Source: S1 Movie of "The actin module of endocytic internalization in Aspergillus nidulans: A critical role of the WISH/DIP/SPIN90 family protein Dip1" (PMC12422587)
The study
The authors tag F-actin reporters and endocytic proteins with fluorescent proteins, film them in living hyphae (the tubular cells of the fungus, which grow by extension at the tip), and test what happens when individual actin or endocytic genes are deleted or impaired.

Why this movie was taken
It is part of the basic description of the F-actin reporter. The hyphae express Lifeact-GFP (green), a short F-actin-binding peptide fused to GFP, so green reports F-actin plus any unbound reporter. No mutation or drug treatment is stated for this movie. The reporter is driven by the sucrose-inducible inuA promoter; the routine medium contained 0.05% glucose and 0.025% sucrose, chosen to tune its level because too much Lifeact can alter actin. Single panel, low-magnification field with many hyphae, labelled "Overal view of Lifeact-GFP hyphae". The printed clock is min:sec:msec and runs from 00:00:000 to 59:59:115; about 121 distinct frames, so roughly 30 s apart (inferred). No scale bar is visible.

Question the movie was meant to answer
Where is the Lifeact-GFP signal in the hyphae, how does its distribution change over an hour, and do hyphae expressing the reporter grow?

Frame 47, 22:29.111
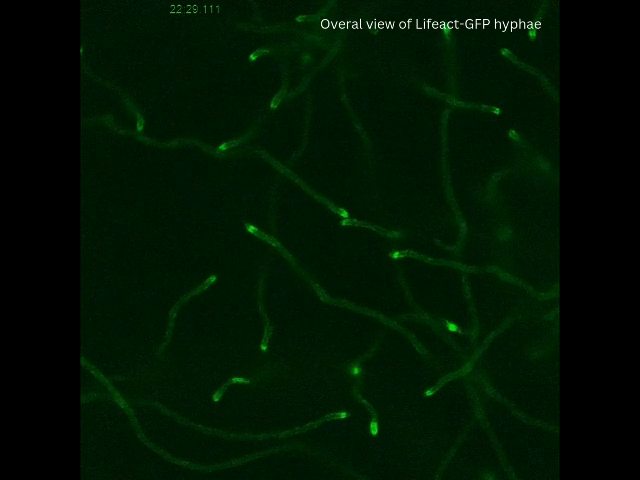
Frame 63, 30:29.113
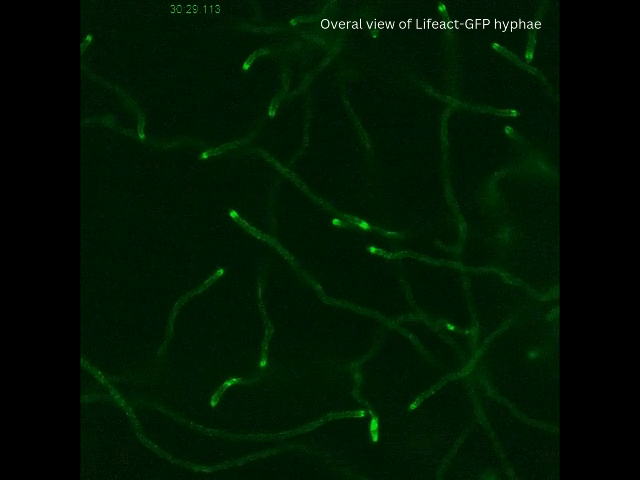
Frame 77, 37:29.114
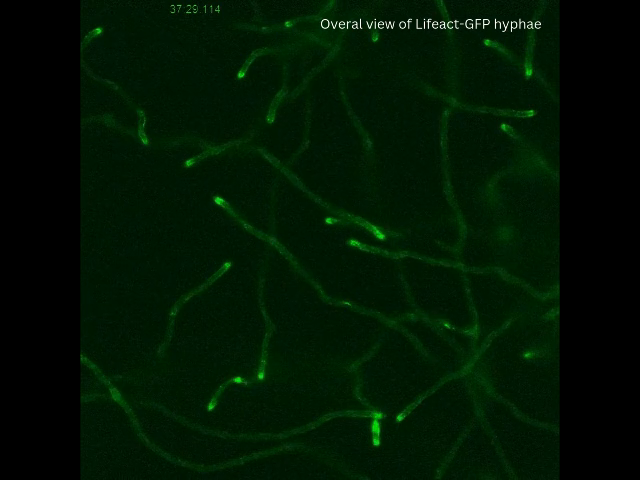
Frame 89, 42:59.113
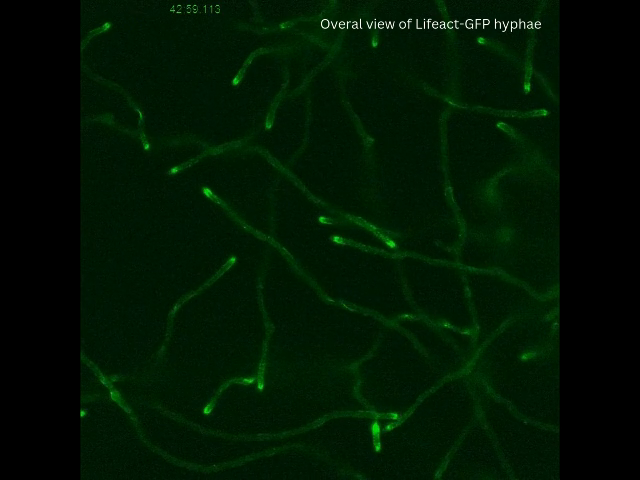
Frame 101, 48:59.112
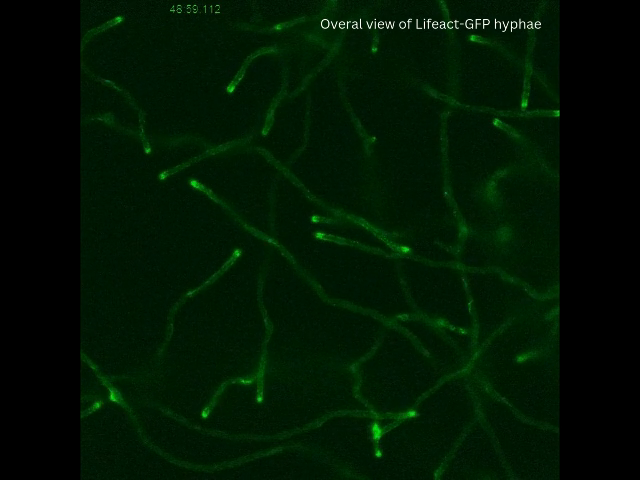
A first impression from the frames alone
A new actin ring forms close to where two tips met about half an hour earlier. Seen: the two tips meet at about 22-25 min and grow past each other. At about 55-56 min a small circle with a dark centre appears on the faster hypha's shaft, brightens and stays fixed. On the contact sheets it lies within about one hyphal width of the meeting point. The notes described the meeting and the ring separately but did not connect them. Inference: the encounter may have left a cortical or wall mark (septin, Cdc42 module, local damage) that later recruits a branch, septum or fusion peg. Dull alternatives: a septum placed at a usual distance behind the tip that lands there by chance, or a branch seen end-on. The slower partner's shaft lies very close, so which hypha owns the ring is not certain.

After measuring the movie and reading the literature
New actin disc near an old hyphal meeting
About half an hour after two fungal hyphae met, a bright actin spot, probably the start of a branch, formed about one hyphal width away, but only 1 of 4 new spots lay at an encounter seen in the film and only 1 of 5 encounters gained a spot, so one case cannot show that the contact caused it.

The decisive test, many encounters compared with random shaft positions, cannot be made here. The film offers one meeting and one new spot near it.

Both parts of the observation are real. The stage is steady. Two tips touch at about frames 46-48. About 30 min later an actin spot rises 7.6 pixels from the touch point, or 1.0-1.4 hyphal widths. It stays fixed, reaches a plateau by frame 119 and enlarges slightly. It is probably on the fast hypha. Calling it a ring is generous: its rim is brighter than its centre, by these measures, in only 1 of 16 frames.

The best reading is a branch starting out, seen face-on. Endocytic actin forms a collar behind each growing apex, and the paper shows that collar in end view as a ring (Fig 1J). In Neurospora, endocytic patches gather where a side branch will emerge, though they form a cap first. A septal ring would look like a bar in side view and contract. But no outgrowth is seen before the film ends, so branch identity is inferred.

Did the meeting place it? Nothing here supports that beyond the coincidence. Of four new fixed spots, one of which grew out visibly, only this one lay at an encounter seen in the film. A check from the first frame found no other hypha's bright tip within 16 pixels of the other three, while the same check found both tips here. Of five encounters followed for more than 20 min, one gained a spot. The spot lay 81-92 pixels behind its apex; the one other measurable branch lay about 105.

Some measurements lean the other way. The window around the first touch covers 11-16% of the shaft made in the film but only 4-5% of the whole visible shaft, so the chance estimate depends on which shaft is eligible. Two comparison shafts existed before filming, so older encounters there are unknown. An unclear late structure near another crossing was left out. These counts are too small to exclude an effect of contact.

Branching on collision is known for Neurospora apices against walls, and septal marks precede branches in Magnaporthe. I found no paper on delayed branching at an old hypha-to-hypha contact, in a limited search. The source passages and figures opened do not report it, and three other movies show single hyphae only. Seen: the meeting and the spot. Untested: any cause linking them.

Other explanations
1. Contact-laid mark that later recruits a branch (about 10%). For: 1.0-1.4 widths from the touch, and the slow tip ran alongside. Against: 1 of 5 encounters, 1 of 4 spots. Not excluded; cause untested.
2. Tip of an out-of-plane hypha or branch rising into focus (about 12%). For: small focus-like change near f106, no z data. Against: does not translate and starts as faint spots on the shaft.
3. Septal contractile ring (about 8%). For: actin labels such rings. Against: they are bars in side view (Fig 1D) and contract (MyoB); this spot is round and enlarges. Septal markers absent.
4. Fusion peg to the slow hypha (about 5%). For: axes are only about 9 px apart here. Against: spot lies nearer the fast axis, the slow tip had moved about 30 px on, no bridge seen.
5. Saturation or compression: rejected, smooth rise, maximum about 210.
Rival 1 concerns cause and overlaps with branch identity, so the figures need not add to 100%.

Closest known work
Nearest: PMC12387980 (opened), N. crassa fimbrin patches gather at the lateral site of an emerging branch, then form cap and collar (17 branches). Same: local endocytic actin marks a branch before it extends. Differs: species, marker, side view, no encounter. Left as new: only the single coincidence of position, which is not shown to be causal.
PMC12422587 (source, opened): collar in end view, Fig 1J; a growing apex, not a shaft site.
PMC6613077 (opened): N. crassa apices split on frontal contact with a wall; immediate, apical, rigid obstacle.
PMC10881174 (opened): Tea1/septin cortical marks below septa precede branches in M. oryzae; septal, not contact-made.
PMC3281053 (opened): A. nidulans MyoB septal ring in end view fills and contracts.
Searches on contact-related branching returned no direct match in titles and abstracts; this is a limited search.

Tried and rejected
Unrestricted slow-tip tracking jumped to the brighter tip at f47; redone with a masked window. First midline picked up neighbours; redone with a two-Gaussian fit. In the first version of this report the three comparison sites had been viewed only from f56 or later (the bend from f90); all are now checked from f1. Spot (441,322) failed the 5-SD onset test and is not counted. The bright body at (377,430) predates the crossings there. Similar onset times (f107-109) are not interpreted because of the f106 step. The late structure near (508,112), close to a crossing, looks like a growing tube of unclear origin; if it were a branch it would make 2 of 5 spots near an encounter.

